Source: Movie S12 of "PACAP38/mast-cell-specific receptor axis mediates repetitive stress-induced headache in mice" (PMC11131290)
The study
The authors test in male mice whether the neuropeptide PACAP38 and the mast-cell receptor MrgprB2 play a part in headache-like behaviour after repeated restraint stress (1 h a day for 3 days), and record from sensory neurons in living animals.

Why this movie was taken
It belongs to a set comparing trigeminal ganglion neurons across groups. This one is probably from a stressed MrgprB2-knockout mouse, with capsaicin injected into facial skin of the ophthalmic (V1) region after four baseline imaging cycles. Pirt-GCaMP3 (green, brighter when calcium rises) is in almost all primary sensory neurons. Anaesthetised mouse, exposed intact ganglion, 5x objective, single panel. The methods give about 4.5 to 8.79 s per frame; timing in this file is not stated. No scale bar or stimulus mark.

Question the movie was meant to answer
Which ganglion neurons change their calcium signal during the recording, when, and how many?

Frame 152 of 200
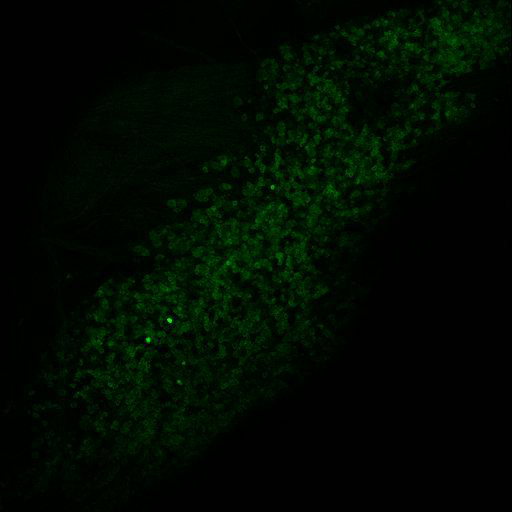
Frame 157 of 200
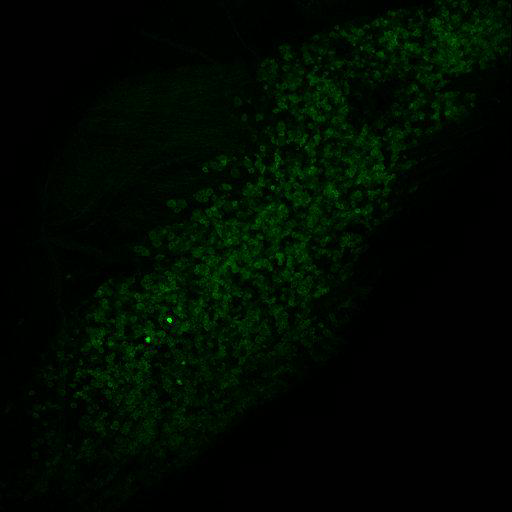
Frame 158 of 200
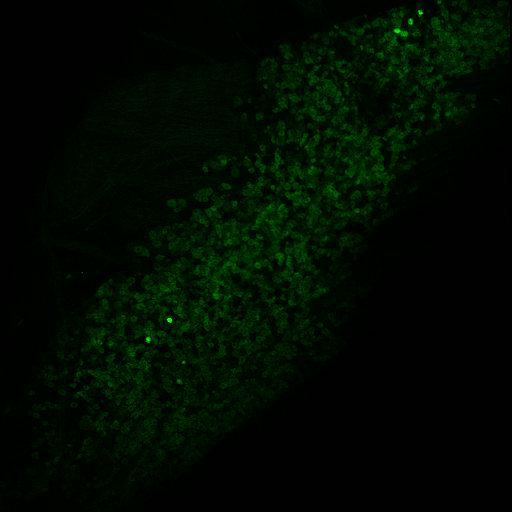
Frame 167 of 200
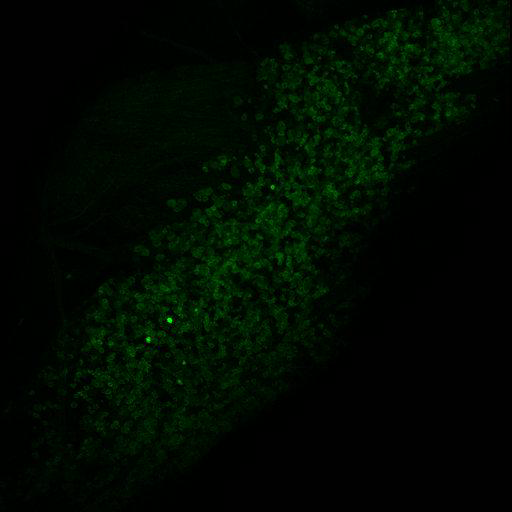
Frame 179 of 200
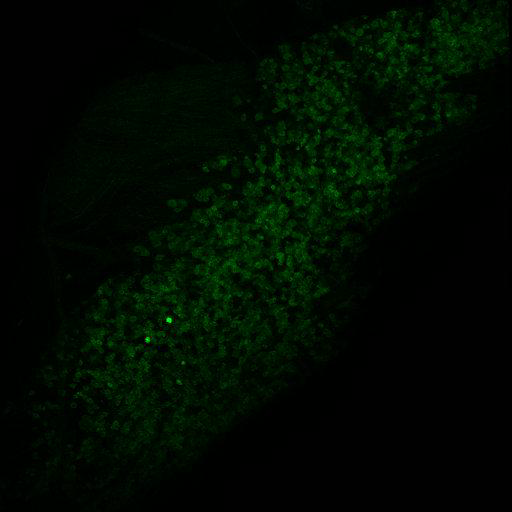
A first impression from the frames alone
Four adjacent neurons, set roughly in a row, fire in the same frame as the largest tissue jump. Seen: four neighbouring somata rise about three to six times between frames 157 and 158, lie along a short oblique row, and were not active before. Two further somata rise too. All other activity in the movie comes from single cells at unrelated times. Only one or two of the four are still clearly bright at frame 160. Known: in nerve-injured dorsal root ganglia, pressing on vessels can make adjacent neurons fire in clusters (PMC12140901), and coupling between trigeminal neurons can rise in an itch model (PMC8909456). Inference: the row could follow a vessel or nerve fascicle, so a local vascular or mechanical trigger, shared input from one skin patch, or coupling are all possible. Capsaicin would more often outlast a few frames, but fast desensitisation is possible.

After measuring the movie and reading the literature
Neighbouring face neurons flash when tissue suddenly shifts
Once in this recording, three (probably four) neighbouring nerve cells in a living mouse's face-sensing ganglion flashed in the very frame in which the tissue jumped most and the edge of a nearby dark gap changed for good, but seven other jumps gave no such flash and the cause is untested.

First, what cannot be tested here: there is no vessel label, no fast imaging, no log of touch, breathing or jaw movement, and no coupling blocker. The cause of the event is therefore unknown, and it happened once.

What is seen is solid. Between frames 157 and 158 three clear somata, and probably a fourth touching one of them, rise 3.2 to 6.2 times above a flat baseline in a row about 28 pixels long, and fade over one to four frames. None is clearly active at any other time. Neurons in this ganglion have no synapses with one another, so a shared trigger is likely.

Frame 158 is also the largest of eight irregular jumps in tissue brightness, spread over axon sheet and somata but weak at the far V3 end. The first reader missed a local component: a curved band beside a dark gap, and a patch nearer the cells, step up in the same frame and stay to the end. The cells returned to baseline while that tissue stayed in its new state, and two remained bright into frames 159-160, which argues for firing and against cells merely entering the focal plane.

Several measurements weigh against local displacement as the cause. Seven of eight jumps had no cluster. Displacement in the burst block was larger at silent jumps 40 and 90 (0.57 and 0.45 pixels) than at 158 (about 0.34). The gap region also changed, mostly in the opposite direction, at 40, 70, 90 and 137. A lone cluster would land on a jump frame by luck about 4% of the time. I therefore give a common physical event about 60%, favouring body movement or touch that excites a shared receptive field (35%) over a direct pull by a vessel or tissue edge (25%).

In other long movies the jumps recur in three of three and a compact cluster in none of three. Brief transients are enriched at jumps in one (p=0.016, or 0.064 after correction) and not significantly in this movie (p=0.12).

Capsaicin is doubtful: the opened filament movie has 15 frames and a caption, while 200 frames fit the 30-minute spontaneous recordings. Genotype and treatment are unknown.

In what I read, the paper does not describe clusters or jumps; its WT PACAP heatmap seems to plot a similar co-activation from another movie. Vessel movement is known to trigger clustered firing in nerve-injured DRG, but not in sham ganglia. What is left as new is one candidate burst in a trigeminal ganglion.

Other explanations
A real shared burst whose timing with the jump is luck (shared skin input or cell coupling): about 15%. For: jump enrichment in this movie is not significant (p=0.12), silent jumps. Against: falls on the largest jump.
Coupling through glia or gap junctions as the trigger with the jump: about 5%. For: adjacency. Against: these cells never co-activate again; no blocker data.
Bright cells entering the focal plane: about 10%. For: jump in the same frame, local changes beside the row. Against: the nearby tissue keeps its new position while the cells return to baseline with different decays, two staying bright at 159-160. A z-stack does not exist, so not fully excluded.
Capsaicin or filament response: about 7%. The 200-frame length fits the 30-min spontaneous recordings (Fig. 3b,d); the captioned filament movie has 15 frames. No stimulus mark or log.
Independent cells by chance: about 3%, given about 0.15 onsets per non-jump frame.

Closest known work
Nearest, opened by passages: PMC12140901. In nerve-injured DRG in vivo, adjacent neurons fire in clusters; 17 of 51 were preceded by abrupt vessel displacement or flow change; poking vessels evokes clusters; Piezo2 needed. Same: adjacent sensory neurons, sporadic burst, abrupt structural change nearby. Different: DRG, nerve injury; clusters never seen in sham ganglia, and poking vessels in contralateral uninjured DRG evoked 1 in 34. Left as new: a single candidate burst in a trigeminal ganglion with no stated nerve injury. Its first report of cluster firing (Zheng 2022, PMC8776619) was not opened.
PMC9522796, opened by passages: neonatal trigeminal explants, correlated pairs lie close together, activity largely gone in adults. Different: ex vivo, pairs, no mechanical event.
PMC8909456 (title and opening of abstract only): intercellular communication in trigeminal ganglia in an itch model.
PMC11017743 (title and opening of abstract only): spontaneous activity in L4 DRG by in vivo imaging.

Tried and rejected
Whole-frame drift (about 0.05 px at 158) and duplicated frames: rejected. Splice or cycle boundaries as cause of the jumps: intervals are irregular and differ between movies and disturbance can begin part-way down a frame, so not favoured, not excluded. Uncorrected clusters in MOESM22 frames 21, 64, 78: for frame 78 the pictures show margin tissue coming into view, so not counted as firing; 21 and 64 were not viewed but do not survive ring subtraction. Uncorrected jump enrichment is confounded by plane shift; the ring-subtracted result is used. The block-step measure spans several frames, partly includes burst frames near the cells, and cannot time the step; the traces in a check do. My first version overstated local deformation: I had left out the larger displacements at silent jumps and the 0.7% rise at the V3 end.

